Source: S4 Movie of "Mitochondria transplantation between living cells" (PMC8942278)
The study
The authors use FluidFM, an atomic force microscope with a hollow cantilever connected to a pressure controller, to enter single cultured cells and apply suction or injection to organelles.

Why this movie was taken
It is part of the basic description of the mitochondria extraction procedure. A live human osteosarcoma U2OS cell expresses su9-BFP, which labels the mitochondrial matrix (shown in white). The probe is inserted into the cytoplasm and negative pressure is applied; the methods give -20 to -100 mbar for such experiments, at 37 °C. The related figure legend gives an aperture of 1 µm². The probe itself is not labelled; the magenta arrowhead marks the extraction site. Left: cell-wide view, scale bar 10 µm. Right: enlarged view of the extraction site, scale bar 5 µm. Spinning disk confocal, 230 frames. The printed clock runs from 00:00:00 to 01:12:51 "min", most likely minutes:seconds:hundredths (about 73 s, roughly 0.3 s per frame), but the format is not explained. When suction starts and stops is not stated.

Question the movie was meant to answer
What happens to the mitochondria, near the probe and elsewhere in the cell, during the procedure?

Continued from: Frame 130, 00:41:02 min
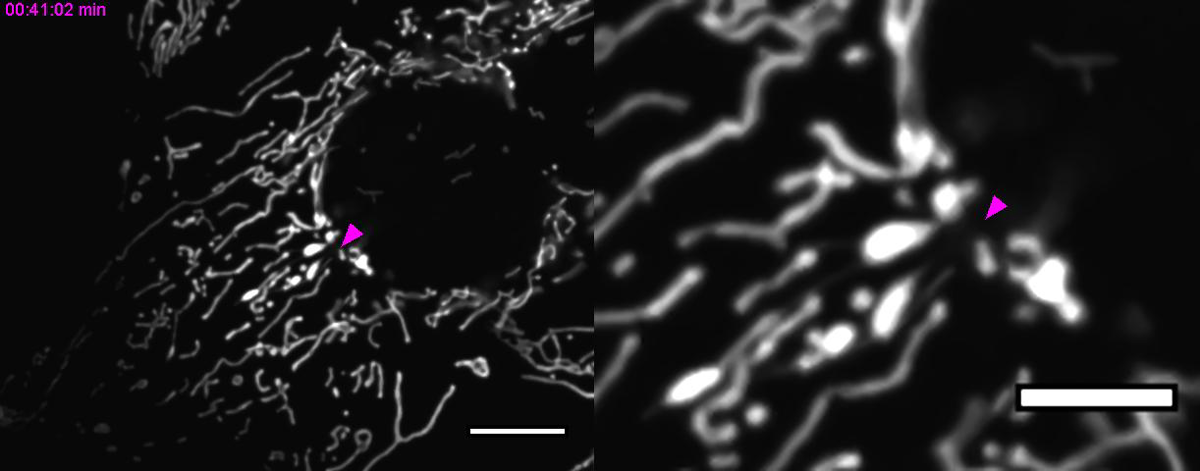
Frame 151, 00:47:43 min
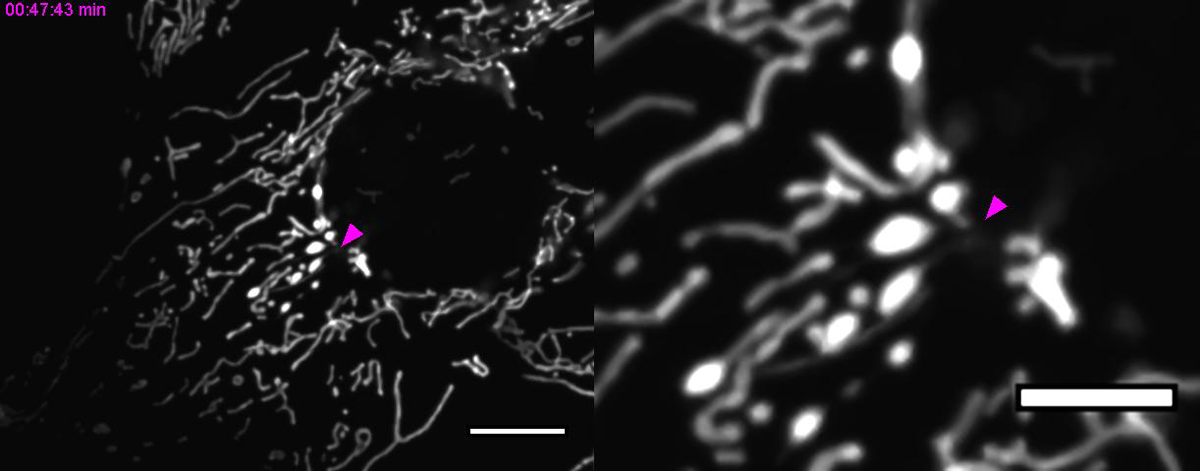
Tension now breaks up a neighbouring mitochondrion that was smooth until this point. First, the small elongated bead beside the arrowhead disappears within one 0.3 s step, probably into the probe or out of focus. The near end of the long tubule below the bead chain then moves about 0.9 µm toward the site in some 1.3 s, taking up the tubule's kink and thinning its shaft. In the next single 0.3 s step, the straightened tubule turns into separate bodies with faint threads between them, which then round up while barely moving. The body nearest the site creeps on and disappears about a second later, leaving a faint streak. So sudden a change all along one tubule fits tension-driven pearling, not successive DRP1 divisions, although thin membrane bridges may persist.

The nuclear-edge tubule pearls more slowly: a spindle-shaped swelling compacts into a bulb above a dim, narrow shaft, and the lower end resolves into lobes. This supports earlier pearling there over tilt alone.

Existing beads become rounder, and their thread toward the site persists. Several close neighbours stay smooth, so mechanical coupling to the pull probably matters more than proximity. Distant mitochondria keep their shapes.

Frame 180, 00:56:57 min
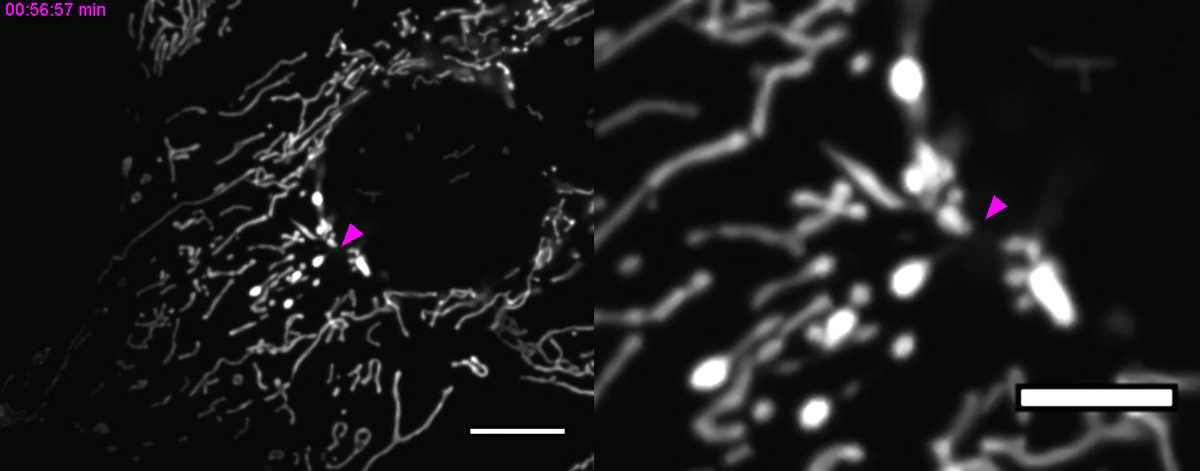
The pull now appears to remove a whole compact mitochondrial body, the clearest candidate for uptake so far. Over about 4 s the large swelling advances some 0.8 µm, its leading edge drawn into a point toward the arrowhead, and its matrix signal falls by about a quarter while a nearby spindle loses only a few per cent. In the next 1.6 s or so the rest disappears from the rear: the front stays at the site while the trailing edge moves up to it and the body shrinks to nothing. Neighbours stay sharp, so a focus change is unlikely. A soft organelle feeding through an aperture of about its own width would behave this way, although the aperture itself is not seen.

The next bulb is probably being drawn in. Nearly steady while the swelling leaves, it then loses its round shape late, dims and stretches toward the site. The bulb on the nuclear-edge tubule has also moved about 0.7 µm inward, and a smooth rod beside the cluster tapers at its far end, perhaps as tension reaches it.

The spindle-shaped bead below rounds up yet keeps a faint thread toward the site, so it probably remains connected. Distant mitochondria are unchanged.

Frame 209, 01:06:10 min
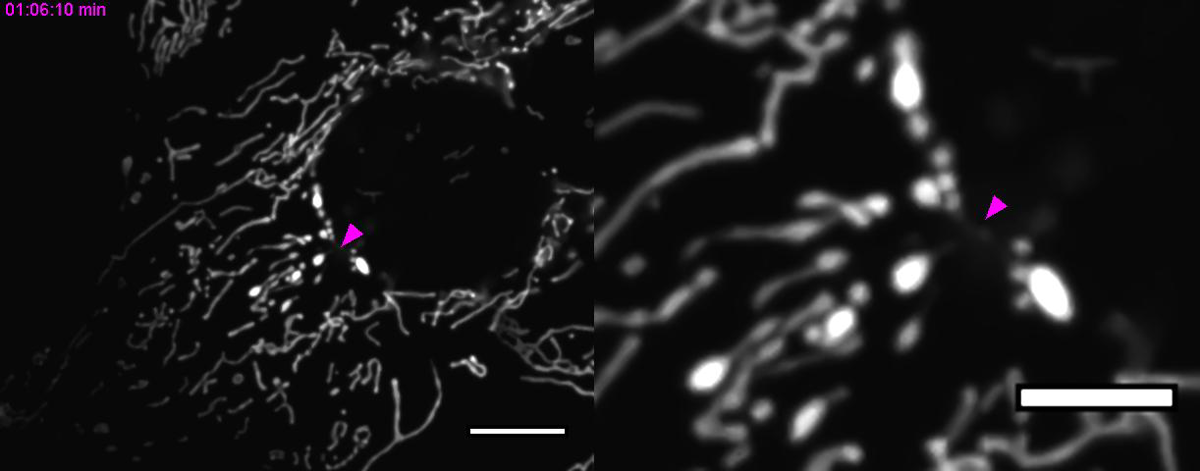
Uptake probably comes in a burst that empties the cluster beside the arrowhead. Its stretched leading piece vanishes within about 1.6 s, while the tapered rod, about 3 µm long, seems to collapse into a bulb at its site-facing end. That bulb and most of the cluster disappear in the next 1.6 s while neighbours stay sharp. Suction into the aperture fits best, though entry is unseen and some pieces could have left the plane.

Pearling then continues more slowly in what remains. The nuclear-edge tubule's dim shaft resolves into a row of beads, partly by coming back into focus. The forked mitochondrion swings and extends about 0.6 µm toward the vacated space, its tip swelling, so tension may be reaching it.

Beyond the arrowhead, a side stub briefly sends a thin strand toward the site, then shrinks to small beads, while its large body rounds up. The bulb nearest the site keeps its thread and barely advances, so tethers probably hold it. Distant mitochondria are unchanged.

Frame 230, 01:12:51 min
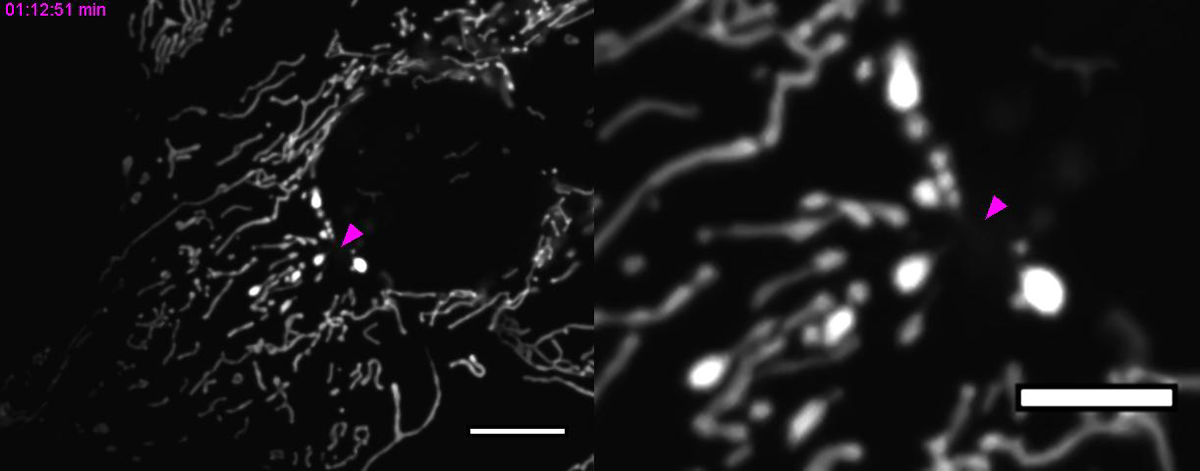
The burst of uptake has ended, and the remaining mitochondria now mostly compact where they are. Over about 6.7 s, the large body beyond the arrowhead takes up one of its two attached side beads in the first second or so, keeps the other as a nub, and rounds from an oval while moving only about 0.2 µm toward the site. Its total matrix signal stays nearly constant, so this is a change of shape, not loss. The upper nuclear-edge bulb likewise draws in its trailing segment. Matrix flow through persisting necks, reducing membrane area, explains this better than rapid new fusion.

The forked mitochondrion creeps another 0.5 µm or so toward the site, but its swollen tip smooths back into a tubule. This weakens my reading of that swelling as the onset of pearling.

The faint strands at the site fade while the nearest bulb stays pointed but barely moves, and in the last few seconds the net drift toward the site stops, so suction may be weaker, stopped or held by tethers. The bead row persists without regaining tubular form. Distant mitochondria remain tubular, so over this roughly minute-long recording pearling and apparent extraction stayed local, probably spreading through mechanically coupled mitochondria; later recovery is untested.

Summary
U2OS mitochondria are membrane tubules anchored to the cytoskeleton and often joined into networks. A local pull therefore stretches tubules and can pass along their connections. I read the clock as minutes and seconds, because distant mitochondria move far too little for 73 minutes.

From the start, one mitochondrion at the nuclear edge extended a thin spike over the nuclear area at a steady 0.2–0.3 µm/s. The spike probably separated from its branched parent near 00:16, kept growing to about 00:30, then withdrew toward its base by about 00:38. Two abrupt local disturbances, near 00:15 and 00:24, probably mark probe movements. Only after the second did mitochondria converge on the arrowhead, fastest at about 00:36–00:42. Their matrix gathered into swellings and their necks thinned, as expected for tension-driven pearling. By about 00:43 a previously smooth tubule had straightened and pearled within a single 0.3 s step. Some links failed, while other beads merged, probably through surviving necks.

A large compact body shrank away at the site by 00:57 and much of a neighbouring cluster by about 01:00, probably into the probe. By 01:13 inward movement had stopped and the remaining bodies had mostly rounded up in place.

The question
The movie answers this largely. Near the probe, mitochondria are drawn inward, change into separate-looking beads (00:28–00:48) and compact (00:41, 01:12). Inward movement between about 00:34 and 00:44 averaged 0.8 µm at 3–6 µm from the site, 0.5 µm at 6–10 µm and 0.2 µm at 10–15 µm, and was under 0.1 µm beyond. Distant mitochondria stayed largely tubular, so within about 73 s I see no cell-wide fragmentation in the imaged plane.

Extraction itself is inferred, but strongly: the first large body lost matrix gradually, then disappeared from its rear with its front at the site, while neighbours remained sharp. The probe is unlabelled, so entry is never seen. Matrix BFP cannot show whether membranes were severed or whether mitochondria kept their membrane potential. In the paper's companion movie with an outer-membrane marker (S6), outer membrane still spans gaps between matrix beads, so gaps here need not be breaks. Without pressure timing or a no-suction control, suction and probe contact cannot be fully separated.

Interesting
1. Pearling spread selectively: some tubules beaded while close neighbours stayed smooth (00:43, 01:12). Tension may travel through membrane continuity or shared tethers. I am moderately confident. Photoactivating the matrix before suction would map continuity; imaging calcium and repeating in DRP1-deficient cells would test local calcium entry and active fission as alternatives.

2. The first spike grew past the arrowhead before anything converged there, at a near-constant speed that survived its break from the parent, and then retracted (00:00–00:38). This resembles KIF5B-driven dynamic tubulation, in which thin tubules extend and retract along microtubules in other mammalian cells (PMC7478960), more than suction. I am moderately confident; mechanical contact could still have triggered it. Labelled microtubules, KIF5B depletion and a pressure log would decide.

3. The body beyond the arrowhead took up a small side bead and rounded while barely advancing (after 01:06). Residual necks may let matrix and membrane relax to a compact form. I am fairly sure of the rounding, less of the cause. Whether such bodies recover is open: in S6, some beaded tubules become smooth again within a minute or so. Outer-membrane and membrane-potential markers, followed after suction stops, would test continuity, function and recovery.

